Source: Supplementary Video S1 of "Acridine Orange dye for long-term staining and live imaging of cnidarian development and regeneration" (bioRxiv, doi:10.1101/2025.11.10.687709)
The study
The authors soak living Nematostella embryos, polyps and adults briefly in Acridine Orange (AO), a commercial fluorescent dye traditionally used to label nucleic acids and apoptotic cells, and test whether it is useful for live imaging during development and regeneration.

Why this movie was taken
It accompanies the time course of animals stained once as zygotes (45 min, 0.664 µg/mL AO in 1/3 artificial salt water, then washed) and imaged as they grow. It shows a live, non-transgenic polyp, with a body column and tentacles, under green fluorescence on a stereoscope with a digital camera (470/525 nm excitation/emission). Green is AO signal; this species also has some green autofluorescence. There is a single view, although the legend mentions panels A' and B'. No clock or scale bar is visible in the supplied frames. The exact age is not given; the text cites the video alongside polyps 46 and 103 days after fertilization. Frame interval and playback speed are not stated.

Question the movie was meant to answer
Where, if anywhere, is green signal seen in a living polyp stained as a zygote, and does its distribution change while the animal is filmed?

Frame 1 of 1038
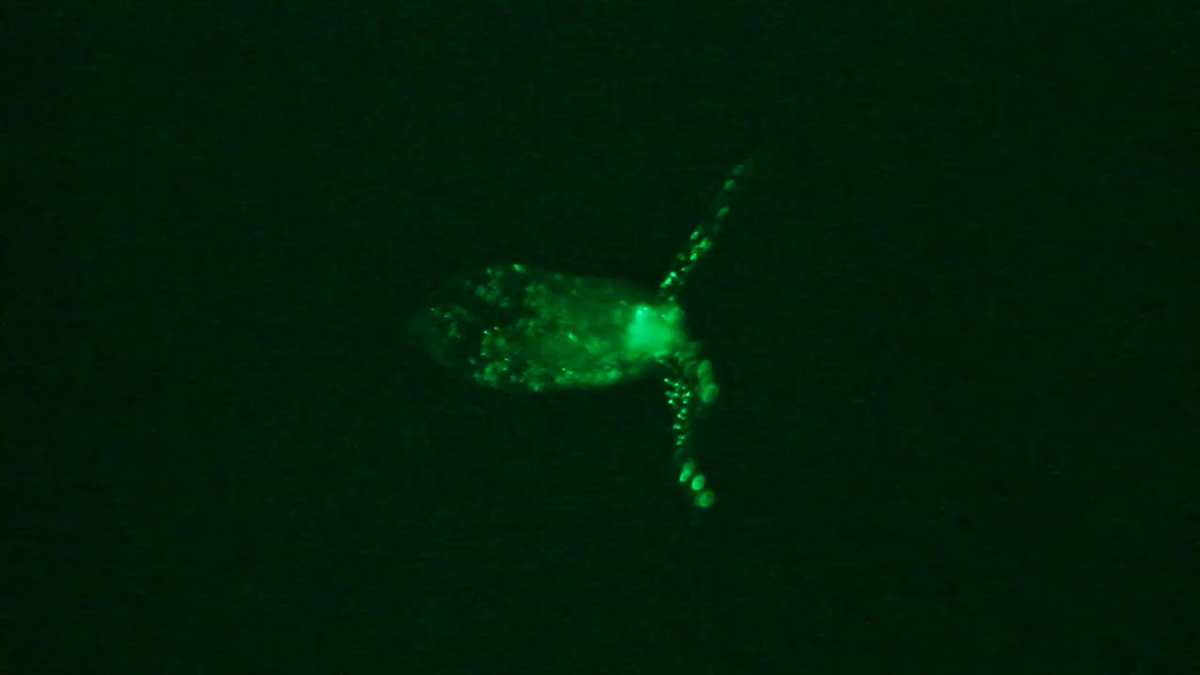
This *Nematostella* polyp is two cell layers, ectoderm and gastrodermis, separated by mesoglea and enclosing a single gut cavity. The mouth opens through an ectodermal pharynx, and the hollow tentacles are continuous with that cavity, so, as known from other work, cilia and muscle contractions can move fluid and particles between column and tentacles. AO is a weak base that crosses membranes, binds nucleic acids and accumulates in acidic compartments. Dye taken up by the zygote should be diluted as cells divide unless something retains it, so the movie asks which compartment still carries signal, and whether that compartment is fixed tissue or mobile material.

The polyp is now extended, with at least two tentacles spread from the oral end. Signal is far from uniform: it is strongest at the oral end, probably the pharynx region, patchy and granular in the column, and discrete in the tentacles, where separate bright bodies line up along the axis. That pattern argues against general nuclear staining. The bodies could be particles in the tentacle lumen or labelled cells in its wall; the larger discs toward the tips may be defocused points rather than bigger structures. One still cannot separate these, nor exclude autofluorescence, especially at the oral end. Movement relative to the wall would be informative.

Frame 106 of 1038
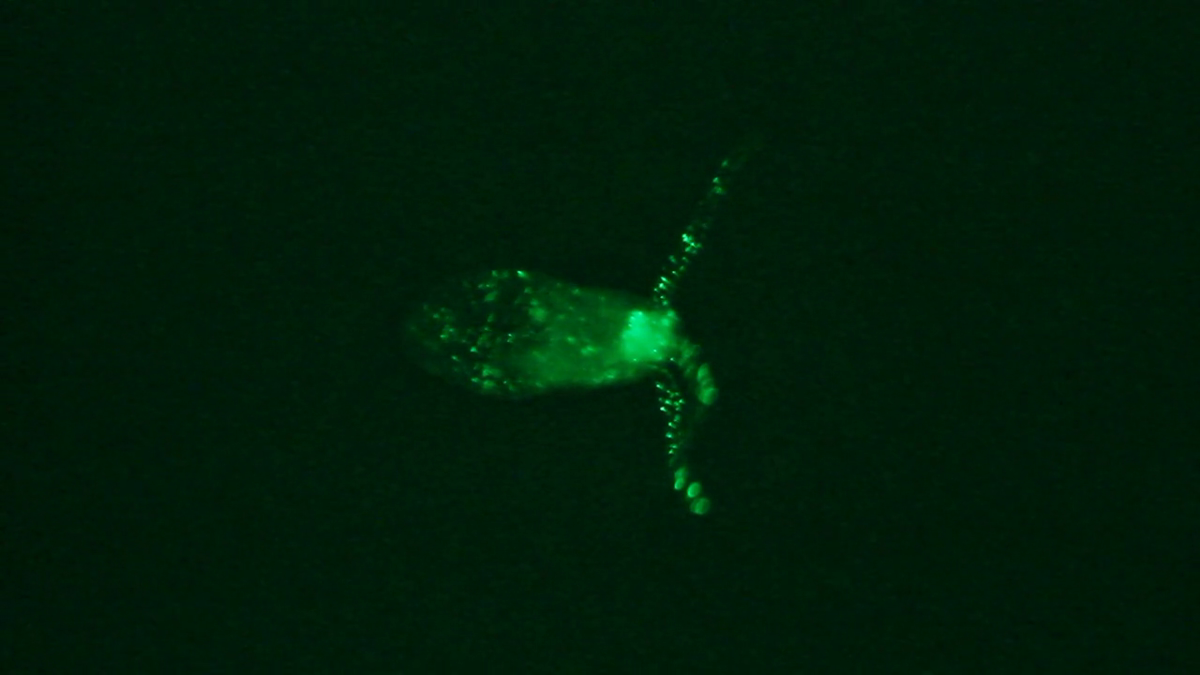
The polyp stays extended with an almost still column wall, yet some AO-positive bodies travel inside it. Several move one after another along a lane through the middle of the column toward the aboral end, covering up to about a fifth of the column's length, while most of their neighbours hardly shift. Wall movement or refocusing would carry neighbours along too, so these are probably particles or loose cells drifting in the gut cavity, or cells crawling along its lining. In other work, small cellular material moves through the body cavity and tentacle lumens of immature polyps (PMC4877951).

The opposite tentacle shows the same mixture. One body creeps distally until it nearly meets the next, and another joins a bright mid-length group, while bodies around them keep their places. In the downward-bending tentacle the bodies keep their order, from the cluster near the base to three discs at the tip, as wall-held cells would. The distal ovals sharpen into points, which supports the suspicion that large discs are blurred. The oral region remains brightest, and a third, shorter-looking tentacle is now clearer.

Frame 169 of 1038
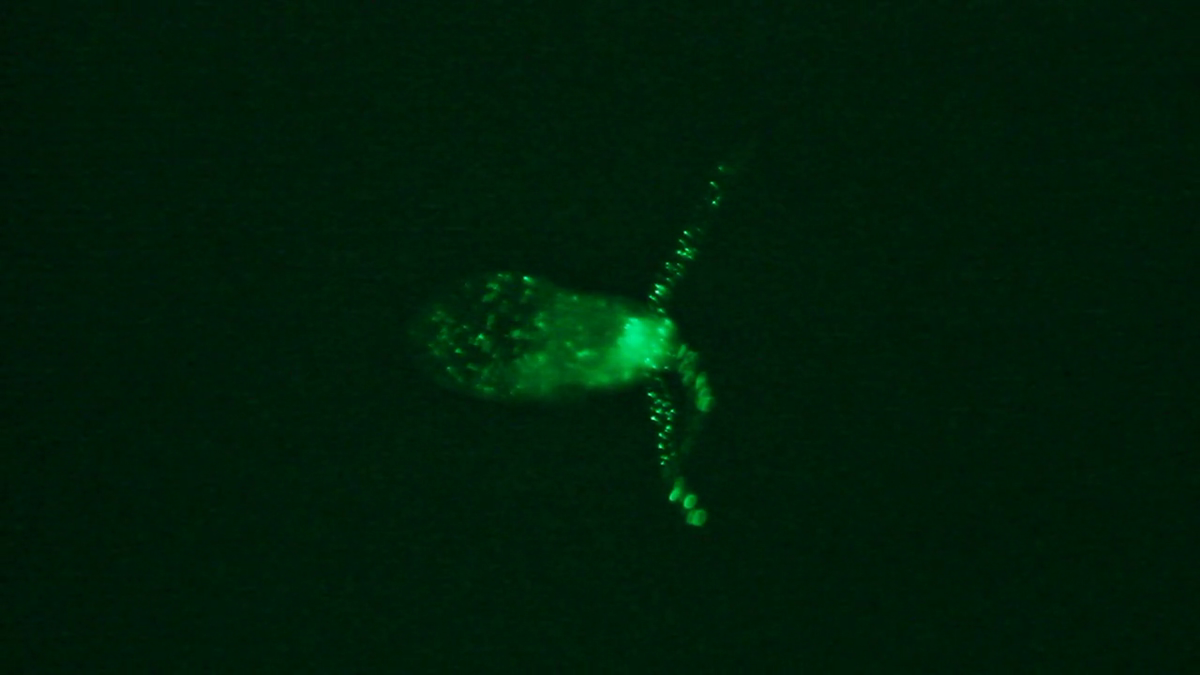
The polyp holds its posture while a few AO-positive bodies keep changing places among many that stay put. In the tentacle opposite the bent one, the tight mid-length group opens as one body moves out distally and another slips back toward the base. A relaxing wall would move the bodies between and beyond them in proportion, but these neighbours stay nearly fixed, so the two are probably loose material in the lumen or motile cells. The rest form a ladder of points, many side by side, as expected for cells around the tube's wall.

In the bent tentacle, the file of points and the three terminal discs keep their order, and the third tentacle keeps its stack of blurred bodies. In the column, at least two bodies continue aborally along the middle, more slowly than before. The aboral end draws in by a few percent, probably through mild shortening of longitudinal muscle. Late in the interval a blurred glow begins to overhang the mid-column flank on the bent tentacle's side. It could be bulging wall or something lying along the column.

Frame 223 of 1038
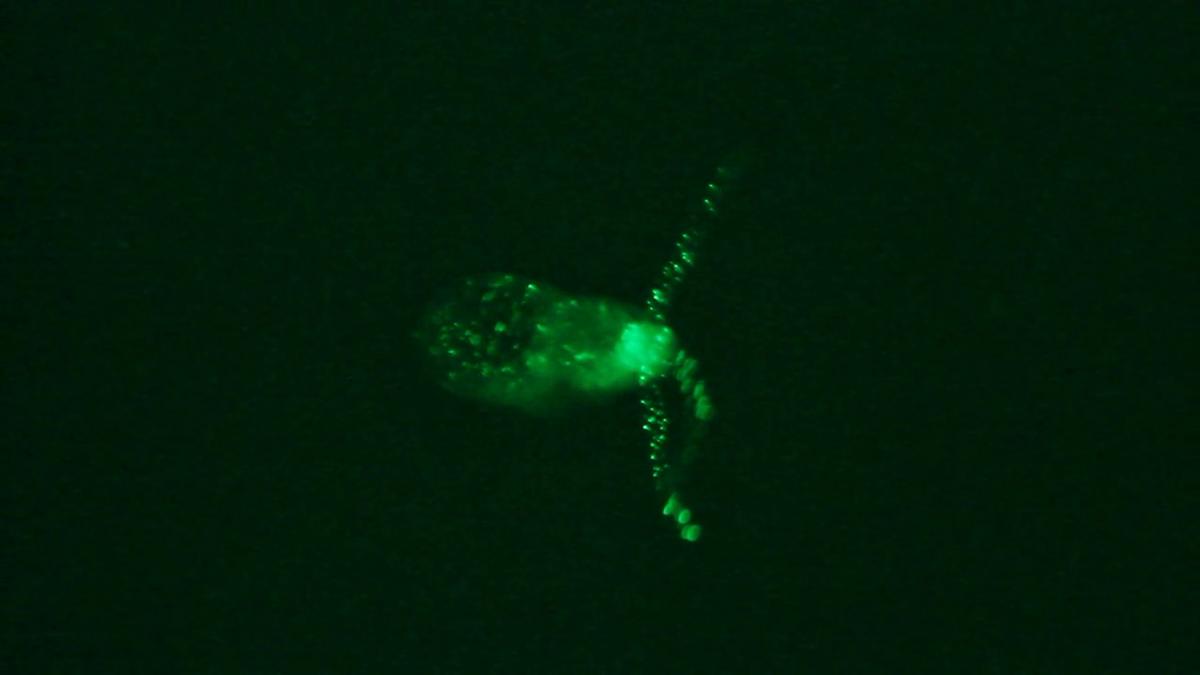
A blurred strip slides out from the column on the side nearer the bent tentacle, leaving a notch between itself and the oral part of the flank. It resembles a waist with a bulge, but the free flank opposite hardly narrows, and the strip is out of focus while column points beside it are sharp. It is therefore more likely a fourth tentacle lying along the column than bulging wall, so no clear circular squeeze is shown. The column does shorten slightly, probably by longitudinal muscle.

Inside the column, most AO-positive bodies hold still, but several continue slowly aborally and at least one moves orally. Such two-way traffic suits circulating gut contents or crawling cells better than deforming tissue. By the end, a bright body has come to the column's edge beside the base of the bent tentacle.

The bent tentacle lengthens slightly and straightens. Its points spread along the axis and its three terminal discs move outward in unchanged order, supporting wall attachment for these. Relaxing longitudinal muscle, which in Nematostella tentacles lies in the ectoderm (PMC4088927), or gut fluid entering could extend it. The oral signal stays in place.

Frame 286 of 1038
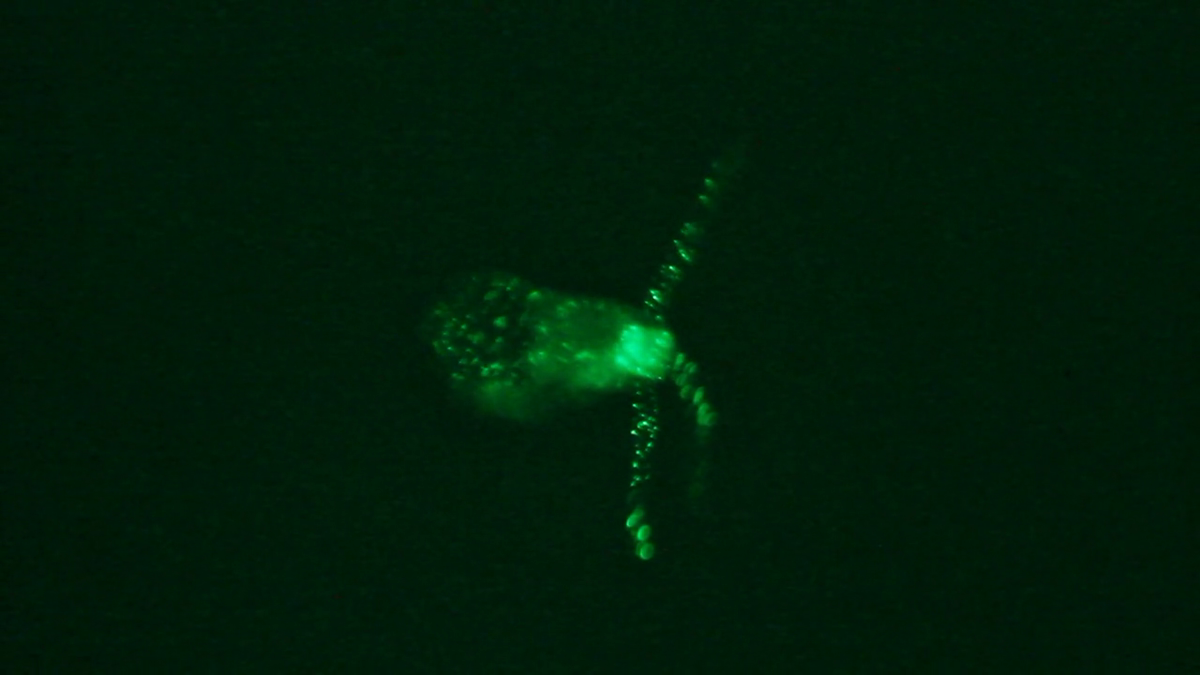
A bright AO-positive body enters the bent tentacle from the oral end of the column. It crosses the base soon after the interval begins, passes the first stationary points and merges with the basal cluster, covering roughly a quarter of the tentacle's length. The points it overtakes hold their order, as do the three terminal discs. Wall-held and mobile signal therefore coexist, and material does pass between column and tentacle, probably through the continuous lumen, carried by cilia-driven fluid or crawling along the gastrodermis.

The strip beside the column lengthens aborally with a rounded, blurred end, as an out-of-focus fourth tentacle sweeping along the body would. The free flank shows only a shallow narrowing oral to the aboral bulge, so any squeeze by circular muscle is mild. Column bodies that were drifting aborally slow down.

The bent tentacle swings aborally from its base and straightens, probably by uneven shortening of longitudinal muscle. As it swings clear, a faint distal stretch stays with the third tentacle, so that tentacle is probably longer than its bright stack suggested. The oral region keeps its strong signal.

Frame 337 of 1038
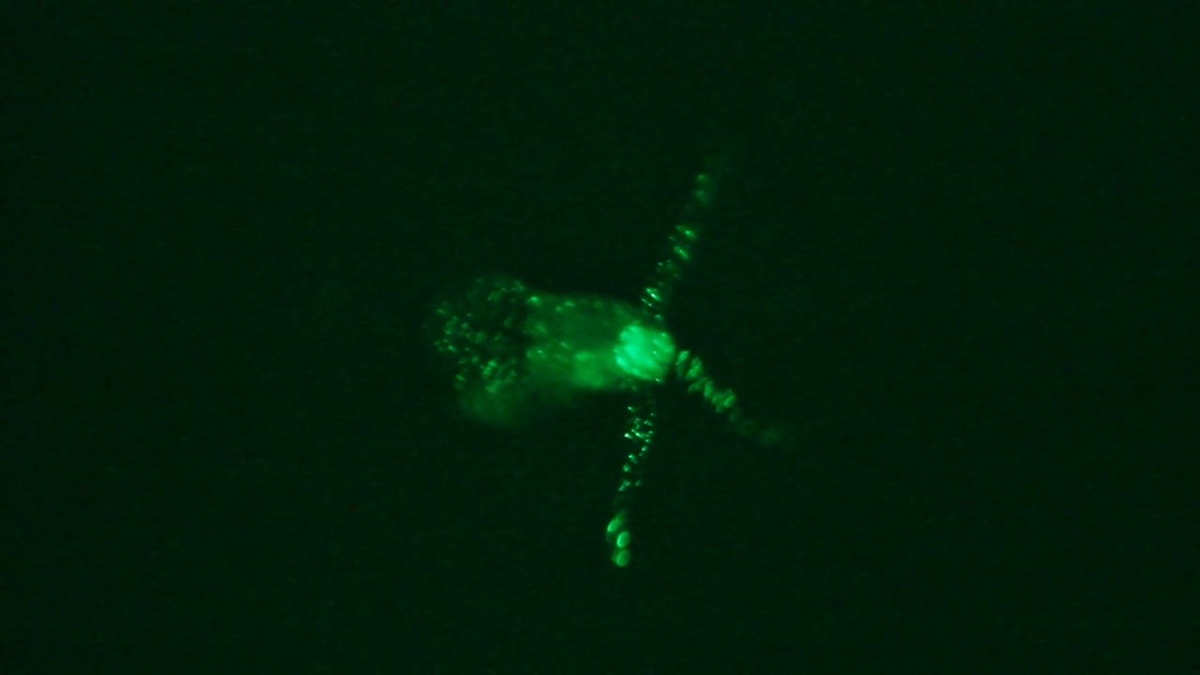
The third tentacle swings outward from its base, away from the bent tentacle, quickly at first and then more slowly, and changes from a hook to a nearly straight tube. Longitudinal muscle probably relaxes on the inner side of the bend or shortens on the other, perhaps helped by gut-fluid pressure. Its faint distal stretch swings with it, which confirms that this is the same tentacle. Most of its AO-positive bodies stay in a stack of roughly transverse rungs, as wall-held bodies would.

In the opposite tentacle, a bright body that had been drifting toward the base reverses. It moves distally past the stationary mid-length group and reaches the next cluster, crossing about a fifth of the visible tentacle in some 40 frames. Its neighbours do not move with it, so tentacle stretching cannot explain it; a current in the lumen or active crawling could.

The blurred strip beside the column now ends bluntly near the aboral bulge and looks more like a separate tentacle. The free flank narrows slightly where the diffusely glowing oral half meets the aboral field of points, perhaps a weak circular contraction. The oral signal stays in place.

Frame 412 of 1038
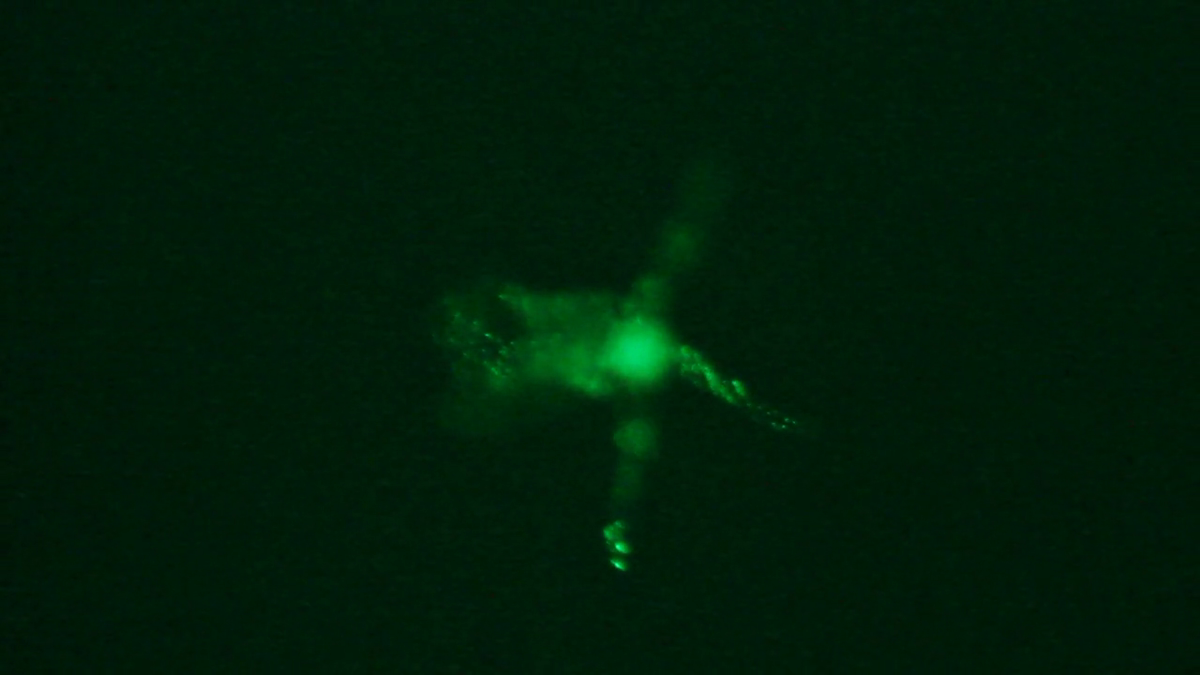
The polyp essentially holds its posture while the focal plane shifts twice. In the first shift, the strip beside the column resolves into a row of at least three AO-positive bodies, set apart from the aboral column by a dark gap. It is thus a fourth tentacle lying along the column, and its earlier sweep produced the apparent body bulge. A shallow waist remains on the free flank without clear advance.

In the second shift, the third tentacle's rungs resolve into many small points and its faint distal stretch proves to carry points too. Its weak outer signal was therefore largely defocus. The terminal discs of the bent tentacle swell, then shrink to compact spots, confirming that small bodies can look like large discs. The haze in the opposite tentacle and the round glow near the bent tentacle's base are blurred points, not swellings or lost dye. When sharper, the oral mass also shows discrete bodies over a diffuse glow.

All four tentacles thus carry small AO-positive bodies. Most keep their places, and the blur at the end hides whether the mobile ones are still travelling.

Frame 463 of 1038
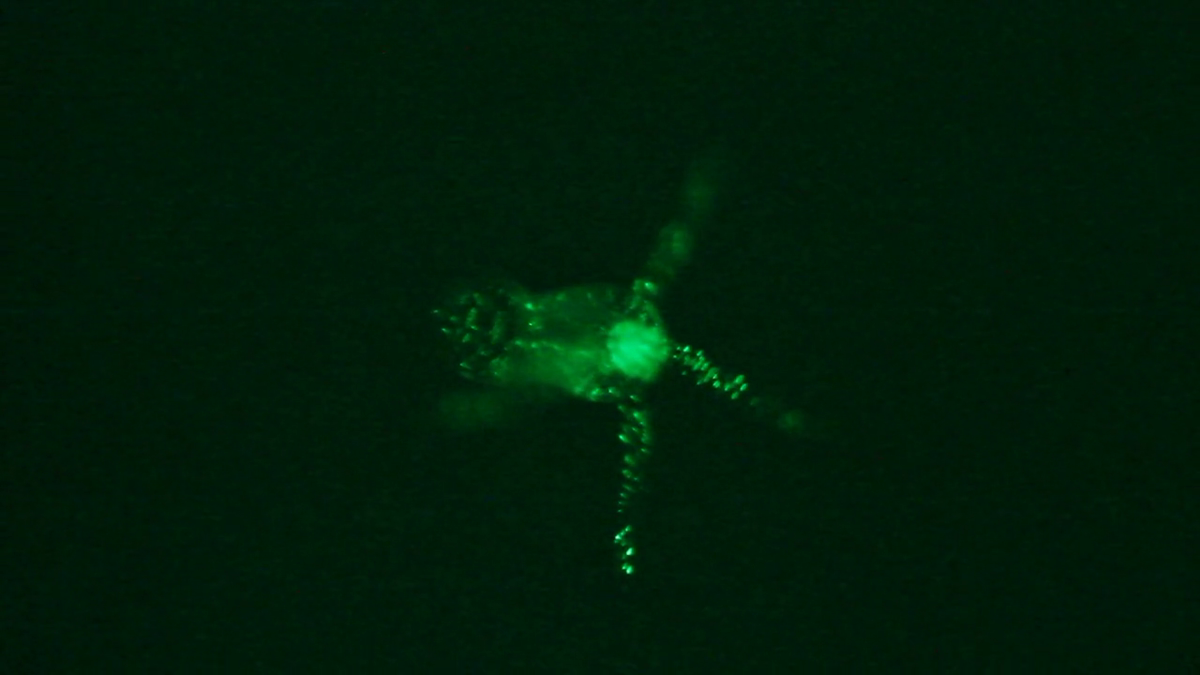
Refocusing brings more tissue into view, so many of the 'new' AO-positive bodies were probably there already. The bent tentacle now carries points from base to tip, some along its edges, as expected for cells around the wall. The third tentacle's proximal bodies sharpen into side-by-side points, so a real transverse arrangement underlies its rungs, although blur exaggerated them.

Most points keep their places, but near the base of the bent tentacle one bright body starts to move out of the basal cluster toward the column. It may be the body that entered earlier, although the blurred frames break the track. Its retreat among stationary neighbours again points to a lumen current that reverses, or to a motile cell.

In the oral half of the column, points form loose longitudinal rows, perhaps along mesenteries or muscle folds. The oral mass shows streaks and a lobed edge, consistent with a folded pharynx. Green autofluorescence in the pharynx region is known from unstained four-tentacle polyps (PMC2910727) and may contribute. The column draws in slightly at its aboral end while the shallow waist persists, and the fourth tentacle remains a blurred haze beside it.

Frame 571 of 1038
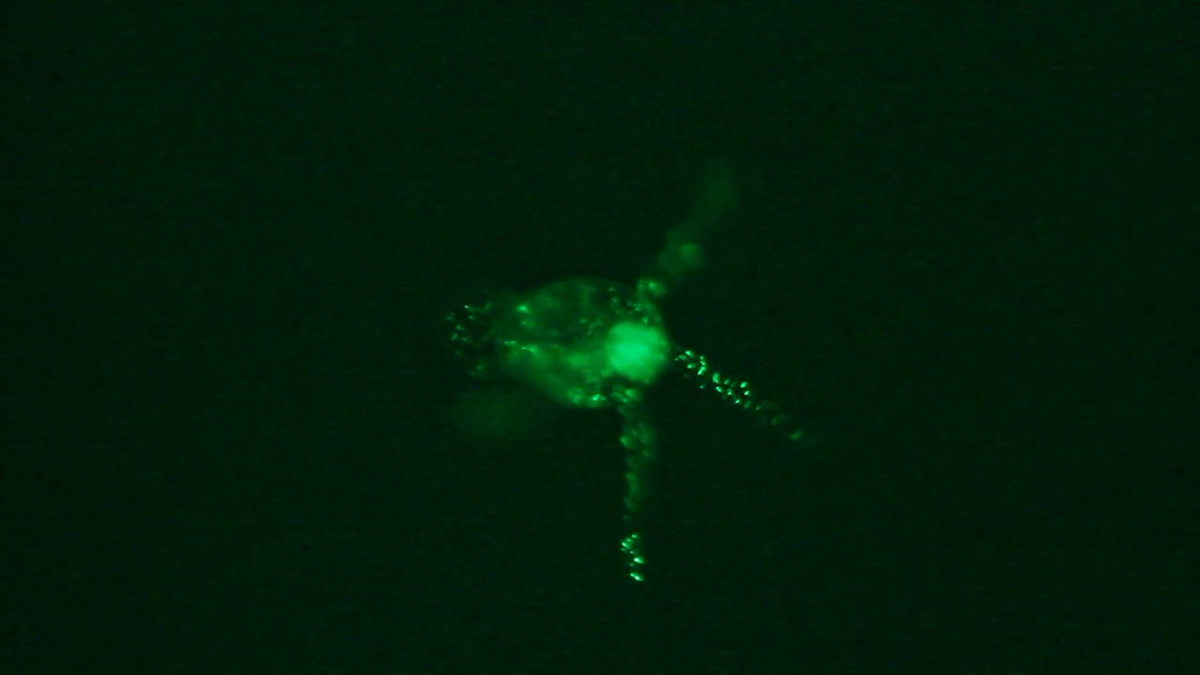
The polyp rounds up the oral half of its column while the aboral part narrows, with little change in overall length. The oral half swells on both sides and its junction with the aboral field of points moves aborally. Circular muscle is probably tightening around the aboral end and pushing gut fluid orally, where relaxed wall bulges. In other work, peristaltic constrictions in this species travel aborally (PMC6825365), and this slow narrowing could be one, although tilting toward the viewer could add to the rounding.

Some points in the aboral field shift orally further than the tip retracts, so gut contents may be moving with the squeeze, though narrowing wall could carry them too. Points at the swelling margin spread with the wall.

The bright body in the bent tentacle continues baseward and reaches the oral end of the column, so material also leaves a tentacle. In the third tentacle, one body moves distally through the staggered points while the others hold their sequence. The bent tentacle's proximal points blur while its tip stays sharp, so dye loss is unlikely. The oral mass remains brightest and in place.

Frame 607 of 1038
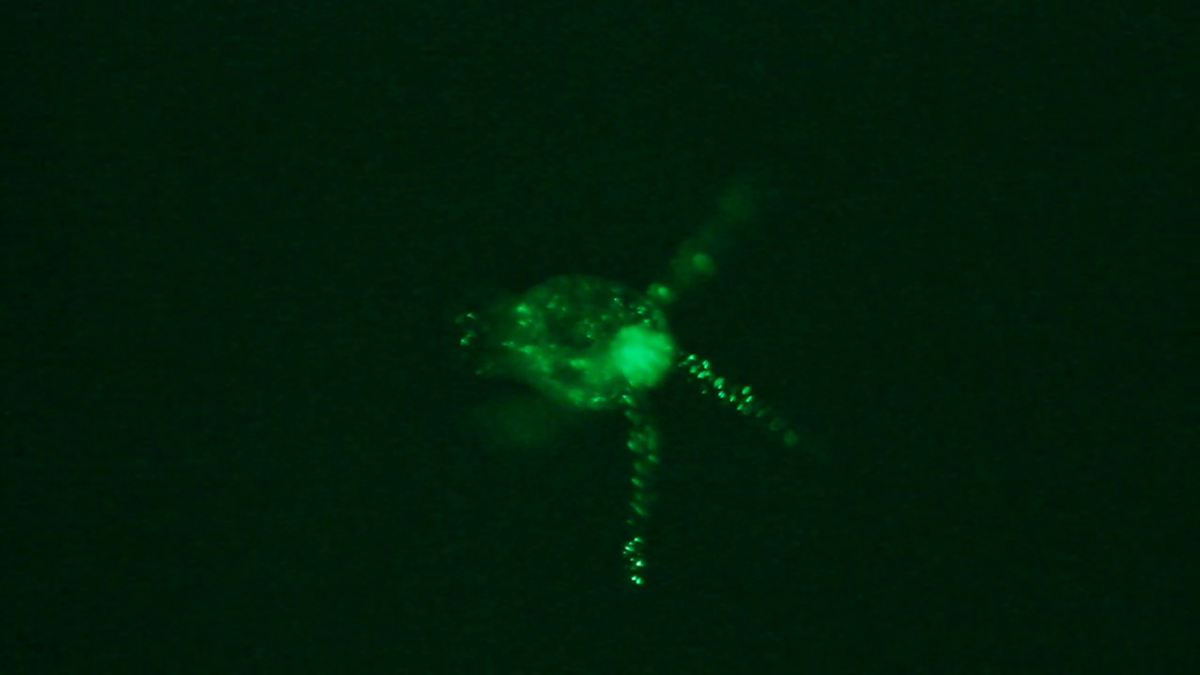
The polyp keeps its length while its aboral end narrows further into a taper behind the swollen oral half. Circular muscle at that end is probably still holding tension as the expanded region extends into it. Fewer AO-positive points remain visible aborally; some have probably been folded under, defocused or taken into the taper.

The swollen wall shows more discrete points, some in rows converging on the oral mass, which fits labelled cells along mesenteries or muscle folds. Sharper focus probably reveals them, because the formerly bent tentacle's proximal blur also resolves into staggered points, confirming they had not lost dye.

In that tentacle, a blurred body travels distally past its neighbours just as the bright one that retreated is lost in the oral glow at its base. Traffic in and out of one tentacle is therefore not a single flush of fluid. The third tentacle mostly keeps its sequence as its tip softens, and the opposite tentacle swings slightly. The fourth tentacle's haze moves closer to the column, and the oral signal stays put.

